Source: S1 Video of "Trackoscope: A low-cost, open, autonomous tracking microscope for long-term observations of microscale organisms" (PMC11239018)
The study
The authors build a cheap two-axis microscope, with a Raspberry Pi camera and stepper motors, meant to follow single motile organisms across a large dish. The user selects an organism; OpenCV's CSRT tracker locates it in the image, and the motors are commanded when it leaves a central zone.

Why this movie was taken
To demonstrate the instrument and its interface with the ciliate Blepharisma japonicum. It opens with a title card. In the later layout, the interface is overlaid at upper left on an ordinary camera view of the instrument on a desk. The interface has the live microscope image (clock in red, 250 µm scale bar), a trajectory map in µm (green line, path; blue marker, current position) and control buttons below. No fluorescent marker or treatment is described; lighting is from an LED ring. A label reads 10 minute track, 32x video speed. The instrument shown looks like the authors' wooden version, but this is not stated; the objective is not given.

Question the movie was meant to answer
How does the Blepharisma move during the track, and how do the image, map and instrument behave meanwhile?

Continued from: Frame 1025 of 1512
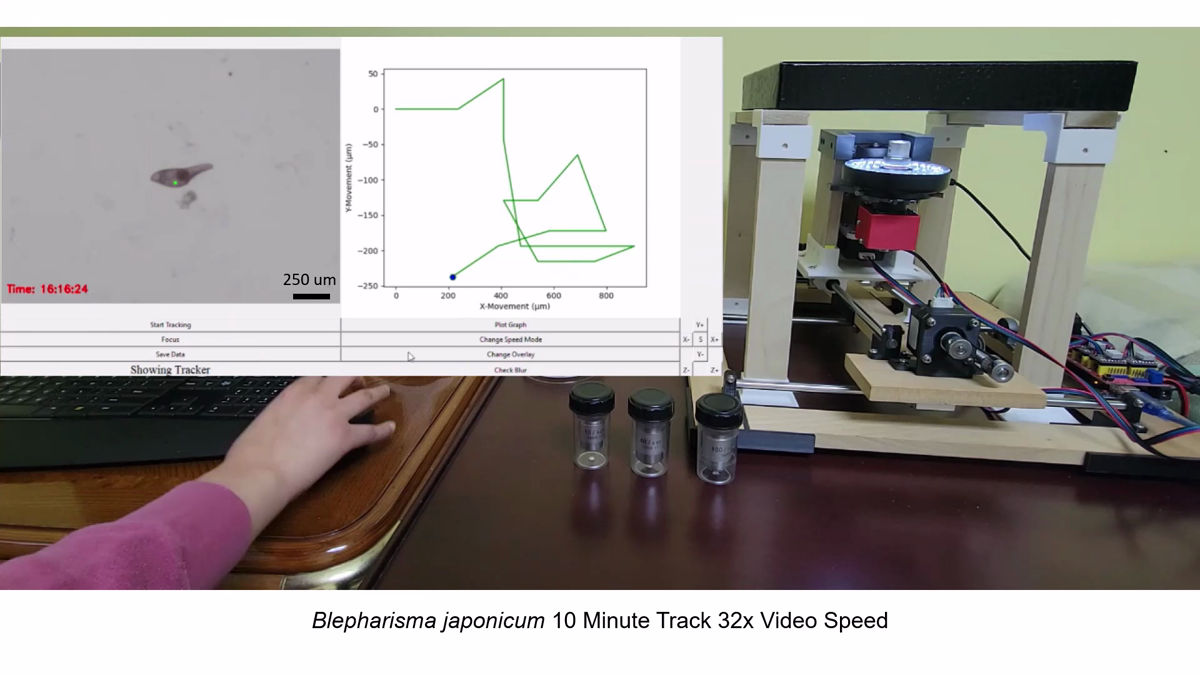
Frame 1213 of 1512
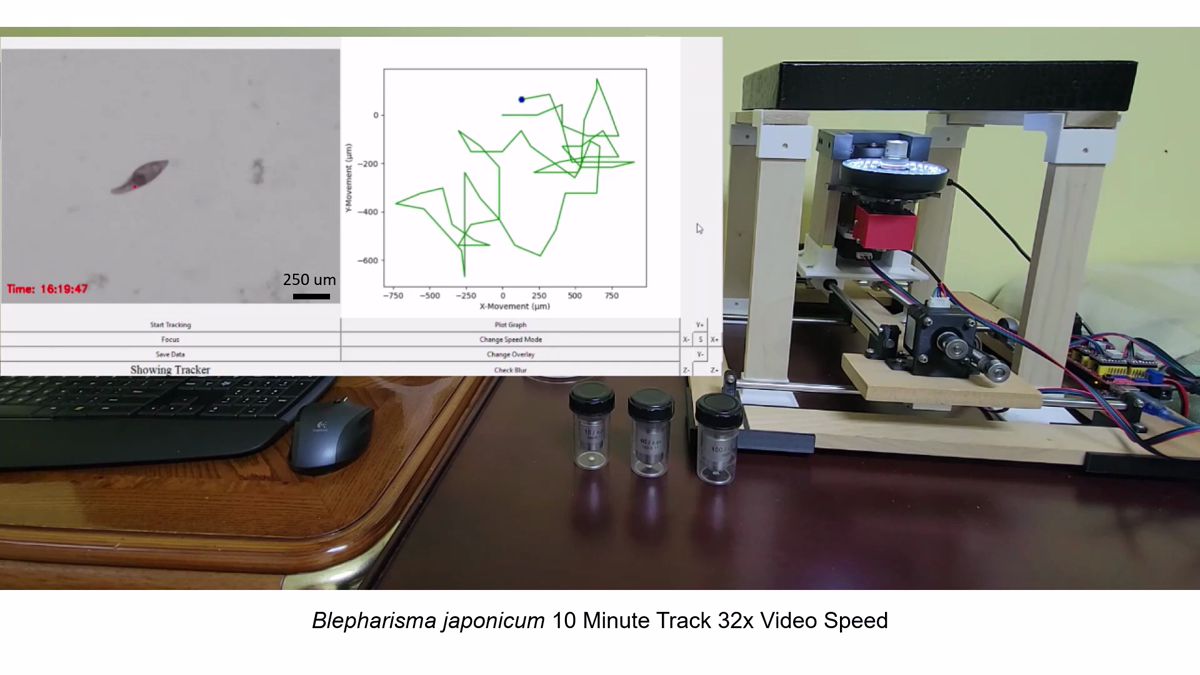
The Blepharisma alternates forward runs with frequent backing and turning, so it ranges more widely but makes little net progress. Since 16:16:24 the map has added very roughly 6 mm, yet the cell lies only about 0.3 mm from where it was and 0.15 mm from the start. The mapped area has grown to about 1.6 by 0.8 mm, so the earlier picture of a small search area needs widening. Against the debris the cell actually swims at about 90 µm/s, three times the plotted average.

At 16:17:44 its front pushes into a debris clump; by 16:17:53 it has retreated more than a body length, blunt end first, and is swinging away. This fits a touch-triggered avoiding reaction: in Paramecium, contact opens mechanosensitive channels, and calcium entry reverses the cilia [PMC8208649]. It also backs and turns at 16:17:23–16:17:30 while a smaller, dark, spindle-shaped swimmer passes about half a millimetre away, without visible contact.

At 16:19:18 and 16:19:27 the cell appears as a small, very dark disc no wider than its body, with an extended view between. It is probably tipped end-on, since a contracted cell should look wider. By 16:19:31 it is foreshortened and blurred while nearby debris stays sharp, so it is also swimming up or down, motion the map cannot record. By 16:19:36 it is extended and in focus again, under steady light and without visible damage.

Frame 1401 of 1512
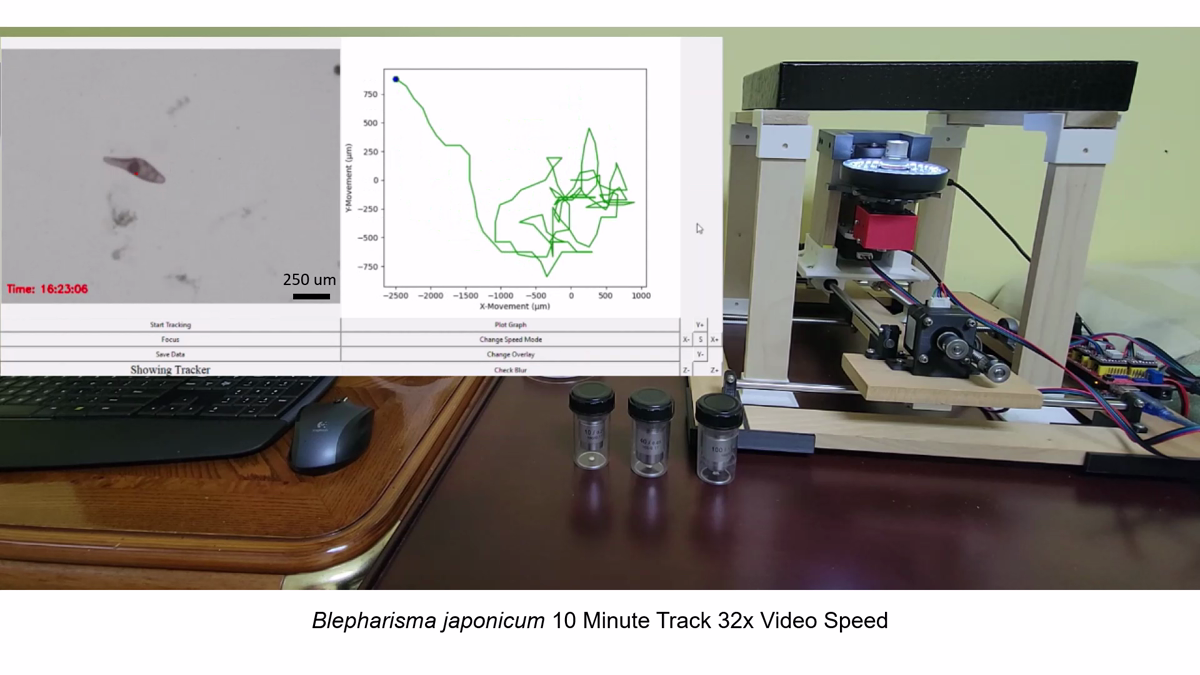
The Blepharisma switches from searching locally to relocating: it stops doubling back and swims away from the ground it had covered for over seven minutes. Until about 16:22:00 it still loops and recrosses its path, including a wide arc around its earlier search area, and many turns begin with backing. At 16:20:52 its front touches a debris clump, and by 16:20:56 it has retreated about a body length, blunt end first. The same happens at 16:22:02–16:22:06 beside other debris. These look like avoiding reactions to touch, with cilia briefly reversing, rather than settling to feed.

After the second retreat, no further backing is detectable by 16:23:06, although views a few seconds apart could miss brief reversals. From 16:22:30 the map plots roughly 2 mm of gently bending course, ending about 2.6 mm from the start; movement past debris suggests nearer 4 mm by the live scale bar. The narrow front leads. Speed on the run is about 115 µm/s, only slightly above the roughly 100 µm/s during local search, so departure reflects mainly rarer reversals and smaller turns.

A smaller, paler spindle-shaped ciliate repeatedly appears nearby and passes within about 0.3 mm at 16:22:48, without making the cell back up. The cell leaves under unchanged light, so food depletion, delayed light sensitivity or chance variation all remain possible.

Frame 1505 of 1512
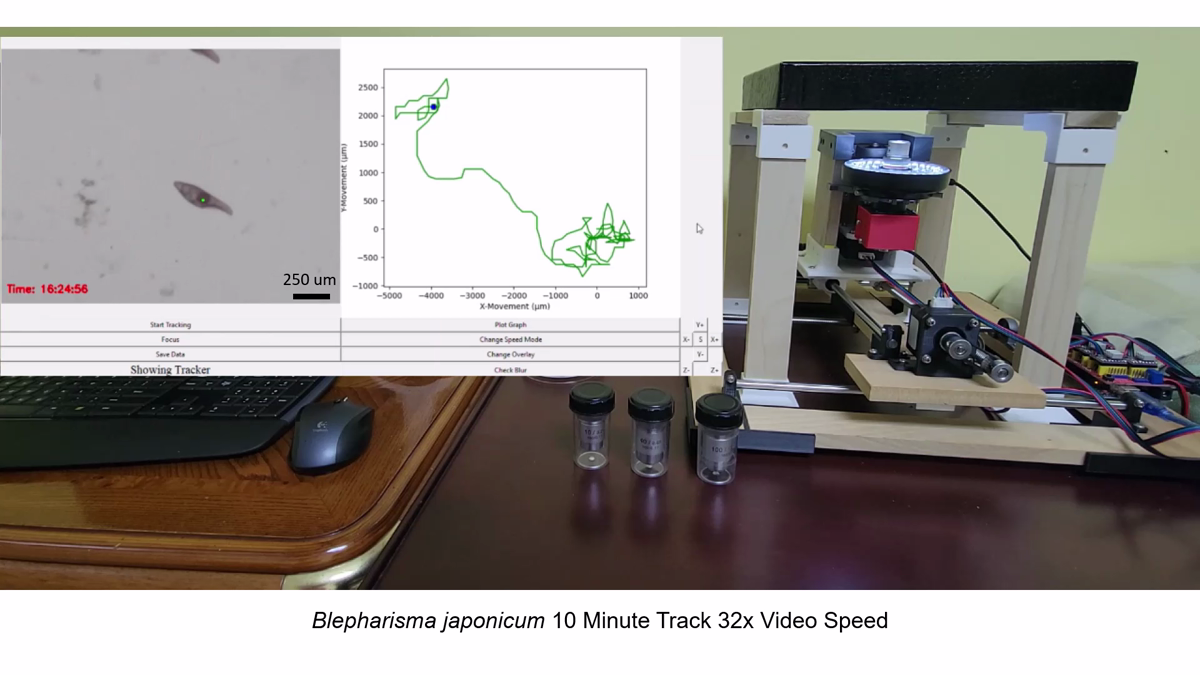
The Blepharisma finishes relocating and returns to local searching about 4.5 mm from its start on the map. It keeps travelling with only moderate course changes until about 16:23:43, and its speed past the debris rises from roughly 110 to 160 µm/s after 16:23:23, implying faster or better coordinated forward beating. It then doubles back repeatedly in a mapped area about 1.3 by 0.7 mm, so by 16:24:56 it is only about 0.2 mm from where that search began.

Backing returns with the looping. The cell moves blunt end first while turning by 16:23:48, again for most of a body length at 16:24:10–16:24:14, and again by 16:24:35. Renewed ciliary reversals therefore probably end the straight run, just as their absence went with it.

The same debris clump keeps returning beside the cell, and a large debris mass lies within a millimetre around 16:24:01–16:24:16, so local food could be holding it there, but feeding is not visible. A similar pigmented, spindle-shaped cell, probably another Blepharisma, comes within about 0.5 mm at 16:23:45, just before the first of these retreats; no contact is seen, so a response to it is only a guess. Renewed looping under steady light weakens sustained light escape as the explanation for the departure; alternating search and travel fits better, perhaps arising spontaneously.

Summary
*Blepharisma japonicum*, a single ciliate about 400 µm long, swims by ciliary beating and changes course mainly by backing up, turning and leaving narrow end first. It did this twice before tracking (16:14:11–16:14:30), then crept at roughly 30–40 µm/s. Calcium-driven ciliary reversal is the known mechanism in ciliates [PMC8208649], but cilia and calcium are not visible here.

Once tracked, it searched locally until about 16:22:00, looping and recrossing its path, with backing at many turns. Three retreats directly followed its front touching debris (16:17:44, 16:20:52 and 16:22:02). At 16:16:21–16:16:24 it turned nearly around without visible backing. Around 16:19:18–16:19:32 it appeared as a dark disc and then blurred, probably tipping end-on and swimming vertically. After 16:22:06 it relocated along a gently bending course at about 115 µm/s, later about 160 µm/s, with no detectable backing until 16:23:45. Backing and looping then resumed in a new area, about 4.5 mm from the start on the map. Speed changed little at departure, so rarer reversals and smaller turns mainly produced it. No damage was visible.

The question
Partly answered. The pattern is clear: local looping, a directed run, then renewed looping (map in frames 1213, 1401 and 1505). The live image shows the narrow front leading on runs and the blunt end leading during retreats, both before tracking (281, 469) and during it.

The image freezes during target selection (853); afterwards the cell stays within view in the sampled frames. The map records stage corrections, omits small movements (1025) and can lag the cell. Net displacement on the run is roughly 1.5–2 times larger by the live scale bar than on the map, and differs between axes; which calibration is right is unknown. Depth is not recorded. The desk view does not let me measure carriage motion. Ciliary beating and feeding remain unresolved, most turns have no visible trigger, and this is one cell.

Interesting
First, the cell alternated between local search and travel, and the straight run coincided with a gap in backing. Reversal frequency may set the mode, through food, membrane excitability or chance. I am confident of the pattern in this track, but not of its cause or generality. Tracking many cells with and without food patches, under dim red and white light, would test this.

Second, the retreats after debris contact look like touch-triggered avoiding reactions, whereas the 16:16:24 pivot showed no backing. *Blepharisma* may have two turning modes, reversal and unequal beating. My confidence is moderate for the touch response and low for two modes, because views are seconds apart. High-speed imaging during controlled touch, with altered external calcium, could separate them.

Third, other elongated swimmers came near: small ones, dark or pale, of uncertain identity, and a pigmented cell, probably *Blepharisma*, about 0.5 mm away at 16:23:45. Shared food could gather cells, or mating-type gamones, known in this genus [PMC10892320], could influence encounters; chance is equally possible. My confidence in attraction is low. Tracking all cells, comparing encounters with randomised paths, and testing fed, starved and mixed mating-type cultures would help.

